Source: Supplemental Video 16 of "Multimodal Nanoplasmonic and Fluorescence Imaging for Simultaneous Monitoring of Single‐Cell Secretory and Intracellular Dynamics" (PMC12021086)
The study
The authors place single living cells in open-top polymer microwells on a gold nanohole sensor, and record label-free secretion maps together with fluorescence and bright-field images, through a 40X water-dipping objective.

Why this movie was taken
It is one channel of a PIP-FUCCI recording of a B2A2 cell (rat IgM-secreting hybridoma), stably transduced by lentivirus. By the text, Video 16 is the PIP-mVenus channel: this reporter is stable in G1, very low in S and accumulates again in G2/M. The frames carry no channel label and the signal is drawn in red, so the companion reporter Gem-mCherry (absent in G1, accumulating from S, present through G2/M) cannot be fully excluded. Signal outside the segmented cell is set to zero. The thin white line is the cell boundary; the dashed circle is unlabelled, probably the microwell or analysis area. One panel, 15 min between frames, clock 0 to 720 min. No scale bar.

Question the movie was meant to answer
How does the reporter signal inside the cell change over time, and which cell cycle phases does it indicate?

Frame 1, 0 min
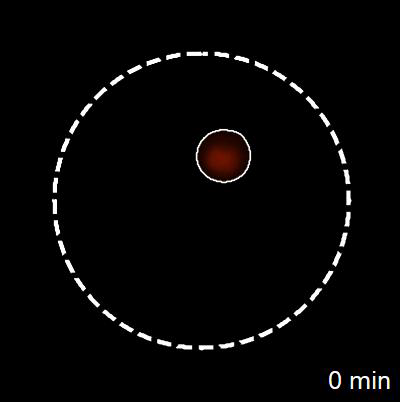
A single hybridoma cell, a suspended IgM-secreting line made by fusing a B-lineage cell with a myeloma, sits alone in its well and carries a reporter whose abundance follows the cell cycle. If this is PIP-mVenus, as the text says, the cell makes it continuously and the cycle controls its destruction. In other cells, when PCNA is loaded onto replicating DNA, the PIP degron binds it and the CRL4-Cdt2 ligase marks the protein for the proteasome, so the signal collapses at S-phase entry and rebuilds once replication ends. The companion Gem-mCherry is instead removed by APC/C from late mitosis through G1, and would rise from S onward. Twelve hours of recording will show which pattern this cell follows, to set beside its secretion.

The cell now is round and undivided, and contains a modest amount of reporter. The protein is concentrated in a broad, slightly off-centre zone with little toward the periphery, which fits a nuclear pool in an interphase cell, although blur hides any nuclear edge. Detectable PIP-mVenus argues against mid-S phase and leaves G1 or G2 open, or the margins of S; Gem-mCherry would instead mean S or G2. One time point cannot decide, so the direction of change matters most.

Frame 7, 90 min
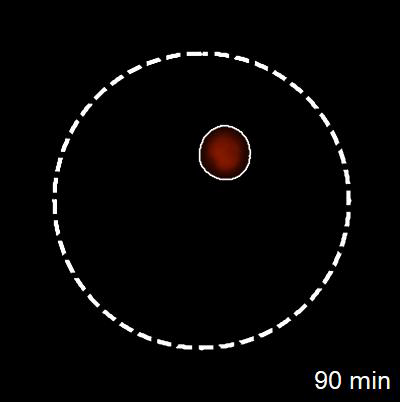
The cell is now accumulating its reporter, so synthesis is outpacing destruction. Its mean signal is about 40% higher than at the start and has climbed at every step but without a sudden jump or loss, fastest in the first 15 minutes. If this is PIP-mVenus, CRL4-Cdt2 is probably not degrading it, because little PCNA is loaded on DNA. The cell is then outside S phase, either in G1 or in G2 after replication has finished, and a rise alone fits both. Gem-mCherry would also climb like this in S or G2, once APC/C-Cdh1 is off, so direction has not yet separated the reporters.

The protein still sits in one central pool with a dimmer rim, supporting a nuclear location in an undivided cell. That pool has broadened and become more centred while the cell flexed mildly and rounded again, probably as the nucleus turned or shifted within a loosely attached cell. Such movement through focus could account for part of the gain, but the signal summed over the whole cell rises by about the same fraction, so most of it is probably new protein.

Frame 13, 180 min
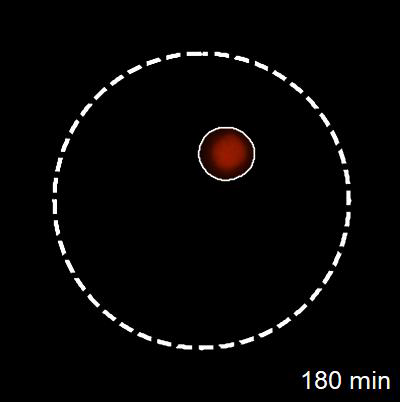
The cell keeps accumulating reporter, and three hours in there is still no collapse of the kind that marks S-phase entry. If this is PIP-mVenus, little PCNA is probably engaged on DNA, so the cell remains in G1 or in G2 after replication. G2 typically lasts only a few hours in cultured mammalian cells, so a G2 cell should soon round up and divide, whereas a G1 cell should lose the signal abruptly when replication starts. A steady rise in Gem-mCherry through S or G2 would look the same so far.

The reporter pool shifts from side to side within the cell and ends rounder and better set off from its dim surroundings, which strengthens the case for an intact interphase nucleus. Because the gain persists across these positions, movement through focus is less likely to explain it all. The cell surface bulges and rounds again, probably through cortical actomyosin activity, without a furrow or division.

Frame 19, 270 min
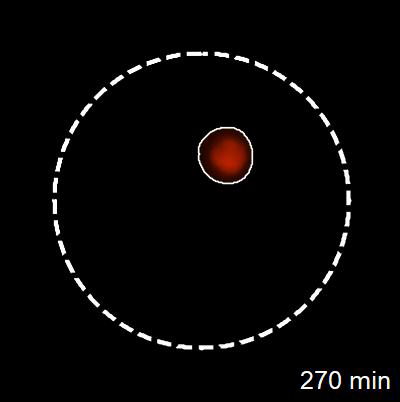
The cell still makes reporter faster than it destroys it, and the nuclear-like pool is brighter again at four and a half hours, after small ups and downs along the way. The cell outline has widened slightly, by about 5% in area since 180 min and 9% since the start, so the cell is probably growing. Because the signal rises without any shrinkage, the gain is a larger amount of protein rather than the same amount packed into less space. If this is PIP-mVenus, replication-coupled destruction has not begun. G2 remains possible, but a rise lasting this long would be an unusually long G2, which averages under two hours in cultured endothelial cells (PMC11564245), so G1 would be somewhat more likely for that reporter. Gem-mCherry building slowly through S and G2 would fit equally well.

The reporter remains confined to one rounded pool. Nuclear envelope breakdown would probably let it spread through the cytoplasm, so the cell has probably not entered mitosis. The pool's brightest part shifts as the cell briefly elongates and rounds again, probably from nuclear tilting or cortical contractions rather than chromosome rearrangement.

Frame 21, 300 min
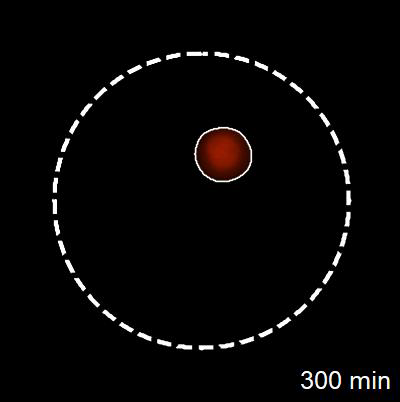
The cell's reporter is being redistributed rather than lost. Over 30 minutes the pool's peak falls by about 15%, mostly in the first step, while the protein becomes more centred and grades more softly into a brighter periphery. The signal summed over the whole cell stays level, and the cell keeps roughly the same size and stays round and undivided, so swelling does not explain the softer peak.

Two explanations remain likely. The nucleus may have turned or left focus, as the earlier fluctuations suggest; a rounded central pool is still discernible, which fits an intact nucleus. Some nuclear reporter may also be leaking as the cell approaches mitosis, which either reporter could show in a cell coming from G2. CRL4-Cdt2 destruction of PIP-mVenus at the start of replication fits poorly, because destruction should lower the total and would not brighten the edge. Continued loss would favour S-phase entry, a furrow would establish division, and recovery of a compact pool would favour movement.

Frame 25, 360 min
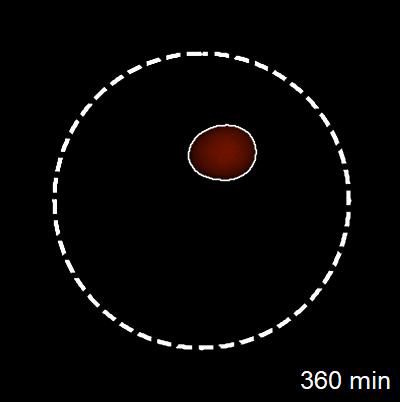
The cell is now probably in mitosis, having reached it from G2. Its rounded reporter pool lasts until 330 min. By 345 min the protein grades almost evenly toward the cell edge while the cell rounds up and its outline widens, with an estimated volume nearly a fifth above that at 270 min, as expected if the nuclear envelope has opened and nuclear protein mixes with cytoplasm. By 360 min the cell has lengthened along one axis, but no furrow shows. Cortical flexing or a slight roll of a loosely held cell could explain this, so it is not good evidence of anaphase.

The signal summed over the whole cell does not fall, so spreading can explain essentially all of the dimming. CRL4-Cdt2 destruction at S-phase entry fits less well, because the outer cytoplasm brightens as the centre fades and the total is kept. The leaning toward G1 at 270 min, on the PIP-mVenus reading, now looks wrong. Division would help identify the reporter: PIP-mVenus should persist and re-enter daughter nuclei, whereas APC/C should clear Gem-mCherry.

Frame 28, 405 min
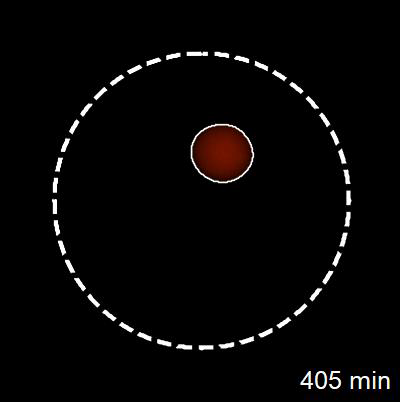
The cell has not divided. It probably remains in mitosis before anaphase, with its reporter still mixed through the cytoplasm. Its long axis tilts by 375 min, then the cell rounds up by 390 min and stays nearly round, with no furrow, which fits flexing or rolling of a loosely held cell rather than elongation of an anaphase spindle.

The reporter stays spread out and about equally bright for an hour after the compact pool dissolved, and no nuclear-like pool re-forms. This argues against a brief tilt of the nucleus, though a lasting loss of focus could look similar. Steady brightness also weakens S-phase destruction of PIP-mVenus. Gem-mCherry could persist too, if the spindle checkpoint is still holding APC/C-Cdc20 back. An hour is within the usual range for mitosis in cultured cells, so no arrest need be invoked yet.

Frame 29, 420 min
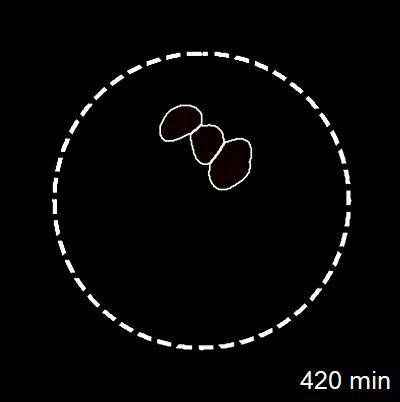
The cell has divided between 405 and 420 min, briefly into three bodies, and has lost most of its reporter at the same time. Three touching bodies of unequal size replace the round mother, each about 85% dimmer. Cytokinesis partitions protein without diluting it, and flatter daughters should dim only modestly, so most of the reporter has probably been destroyed.

This loss changes my view of the reporter. PIP-mVenus should survive division, whereas Gem-mCherry dims rapidly around cytokinesis in other cells (PMC11219882), as APC/C destroys it after the spindle checkpoint is satisfied. This movie therefore more likely shows Gem-mCherry, despite the text. The earlier rise then fits S/G2, and the daughters would be entering G1.

The bright-field recording of the same cell shows three distinct bodies, plus a small round body beside one outer cell that lies outside the drawn outlines. The middle body is therefore not an outlining error. A multipolar spindle, perhaps from extra centrosomes, could explain it; such divisions take longer in other cells (PMC2289843). An unstable cortex throwing out lobes and blebs during a two-way division is equally possible, because chromosomes are not labelled. Death with membrane rupture could also release reporter, but the three main bodies have smooth outlines.

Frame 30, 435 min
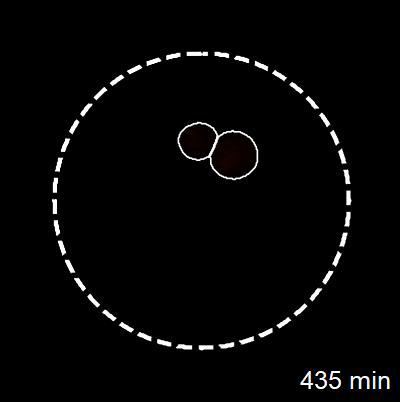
The dividing cell has resolved into two touching daughters of unequal size, so a three-way split was not completed. The elongated bodies of 15 minutes ago are gone and both daughters are nearly round, as expected when the cortex relaxes after cytokinesis. The smaller daughter matches the former outer body in size, while the larger is somewhat bigger than its counterpart, so the middle body was probably drawn back into it. In other cells, cytokinesis can fail during or after a tripolar mitosis and leave a polyploid cell (PMC13325660), which would be one outcome here. The middle body may instead have been a transient cortical lobe of a two-way division, or have slipped out of view beneath a neighbour. In the bright-field recording the small separate body has also gone from its place, so the whole cell surface was probably settling.

Both daughters still hold only a trace of reporter, lower again than at 420 min and slightly more in the larger, with no nuclear pool rebuilding. That fits Gem-mCherry kept low by APC/C in early G1, and smooth, rounded daughters make death less likely.

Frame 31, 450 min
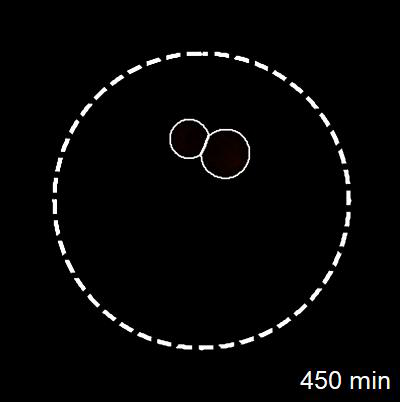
The two daughters are settling into early G1, and neither is rebuilding its reporter. Both round up a little more and shift together while keeping a flat shared contact, so they still adhere and may remain joined by a midbody bridge, which this channel cannot show. No third body returns, which supports a two-cell outcome, though not how the middle one disappeared.

Thirty minutes after the loss, the signal is still only a trace. That fits APC/C, by now probably with Cdh1, continuing to destroy newly made Gem-mCherry; PIP-mVenus should be gathering in the re-formed nuclei. The larger daughter's faint residue moves to the side away from its sister, more likely because the cell or its contents turned than through new synthesis, and it may be partly autofluorescence.

The size difference persists: if both are spheres, the larger daughter has nearly twice the volume. Uneven cytokinesis or reabsorption of the middle body could explain this, but chromosome content remains unknown.

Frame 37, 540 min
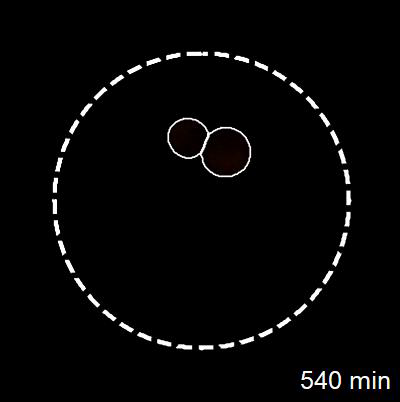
Both daughters remain in a low-reporter state that fits G1. Two hours after the loss, each still holds only a trace with no compact nuclear pool. The level is flat until about 510 min, and the slight lift by 540 min is too small to read as renewed accumulation yet. If this is Gem-mCherry, APC/C-Cdh1 is probably still destroying nearly all that is made, and neither daughter has clearly passed the point near S-phase entry where Cdh1 is switched off. PIP-mVenus should have begun to reaccumulate by now, unless both daughters had entered S phase almost at once, which is unlikely, so the case for Gem-mCherry strengthens.

The larger daughter's faint residue wanders within the cell without growing much, which fits autofluorescence or undegraded protein better than new synthesis. The daughters rock slightly but keep their shared contact and unequal sizes, with no growth clearly beyond the small fluctuations in outline. Neither bursts, shrivels or fragments, which makes death a weaker explanation for the loss, though smooth outlines alone do not prove viability.

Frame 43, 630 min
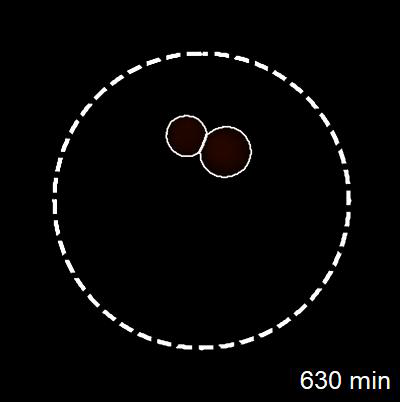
Both daughters have begun to rebuild their reporter, so synthesis now outpaces destruction. The rise is clear in both by 555 min and its onset lies at about 550-565 min. By 630 min the signal is more than twice its 540 min level, well beyond the earlier flicker but still far below the mother's peak. If this is Gem-mCherry, APC/C-Cdh1 is probably being switched off; in other cells Emi1 accumulation and Cdk2 phosphorylation of Cdh1 do this at the end of G1 (PMC4802413). That places both cells near the G1/S transition after a low phase of a little over two hours. mCherry matures slowly, so the switch may have come somewhat earlier. A delayed PIP-mVenus rise within G1 would look similar, but would not explain the loss at division.

The sisters brighten almost together despite their unequal sizes, perhaps because they inherited similar regulators from the mother; a focus or illumination drift could also raise both. The protein is centred in the larger daughter but spread broadly, so nuclear import is not resolved. Their outlines barely grow, so size alone does not explain the gain, and renewed accumulation argues strongly that both are alive.

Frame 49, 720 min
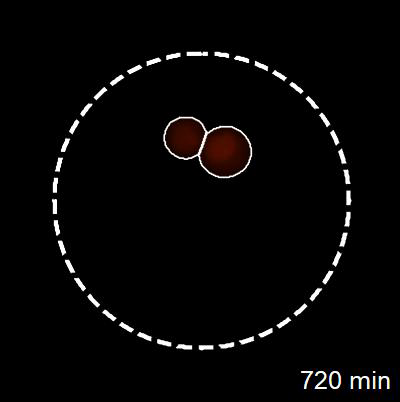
Both daughters keep accumulating reporter, probably as they enter and move through early S phase. The rise continues for 90 minutes with no collapse, nearly doubling the signal though still below the mother's peak, and too steadily for focus flicker. Outlines hardly grow, so the gain is mostly new protein, as expected for Gem-mCherry once APC/C-Cdh1 is off.

In the larger daughter the protein now gathers into a broad off-centre pool with a dimmer far side, resembling the mother's interphase nucleus; the smaller one shows a fainter version. The larger is pulling ahead, so the sisters are less matched than at 630 min. It may simply be thicker, be making more reporter for its size, or carry extra chromosomes and reporter copies from the odd division.

Overall, a rise, loss at division, a low phase of a little over two hours and a second rise fit Gem-mCherry through S/G2, M, G1 and S. PIP-mVenus fits poorly. A DNA-replication marker or a labelled, working companion channel would settle it.

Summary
If the cell makes its reporter continuously, as expected, the cell cycle controls its destruction and signal reports protein balance. From 0 to about 270 min, the undivided hybridoma cell accumulated reporter in a compact, probably nuclear pool while growing slightly. Around 300 min the pool softened and its peak dimmed, but the total signal held. By 345 min the protein had spread through a larger, rounder cell, as expected after nuclear envelope breakdown, again without loss. It stayed diffuse until 405 min, probably while the spindle checkpoint delayed anaphase. Between 405 and 420 min the cell divided and its signal fell by about 85%, too much for partition between daughters to explain, so the protein was probably destroyed. Three bodies at 420 min, also distinct in bright field, resolved into two unequal, touching daughters by 435 min. Both stayed low until about 550-565 min, then accumulated reporter through 720 min, still below the mother's peak. The daughters' diameters rose about 6-9% after 450 min, roughly 20-30% in volume if spherical, supporting viable, growing cells.

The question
The movie answers partly. The signal rises (0-270 min), spreads with its total kept (345-405), collapses at division (405-420), stays low (420 to about 550) and rises again (to 720). The division itself is clear. The collapse coincides with division rather than with an undivided cell entering S phase, which fits APC/C destroying Gem-mCherry better than replication-coupled loss of PIP-mVenus. A PIP-mVenus rise lasting more than five hours before mitosis would also need an unusually long G2 (average 1.8 h in endothelial cells, PMC11564245). On the Gem-mCherry reading, the phases are S/G2, mitosis, G1, then probable early S in the daughters. This contradicts the text's channel assignment, which these unlabelled frames cannot settle. They also cannot place the S/G2 boundary or confirm replication. A matching recording with the same outlines (Supplemental Video 18), probably the companion channel, shows no signal in the cell at any time, so it does not help; a labelled, working second reporter or PCNA is needed.

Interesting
1. The daughters differ about twofold in estimated volume, after a transient third body at 420 min that bright field shows was real, with a small fourth body beside it. An off-centre spindle, a failed multipolar division or lobes thrown out by an unstable cortex could explain this. The inequality is fairly certain, the multipolar origin a guess. Labelled histone and tubulin, with sister secretion compared, would test it.

2. The mother appears swollen by roughly a quarter in volume at 405 min compared with 270 min, assuming a sphere, and the young daughters together fall nearer the earlier value. Other cells swell by 10-30% on entering mitosis (PMC7423972). I am moderately confident of the larger outline, less of the volume, because flattening would look similar. Three-dimensional membrane imaging or fluorescence-exclusion volume measurement would test it.

3. Both daughters resume accumulation within about 15 minutes of each other, a little over two hours after division, despite unequal size. If this is Gem-mCherry, inherited Cdk2 activity, rather than cell size, may set a short G1. Timing is fairly clear, mechanism speculative. Many sister pairs with a Cdk2 sensor and labelled PCNA would test it.

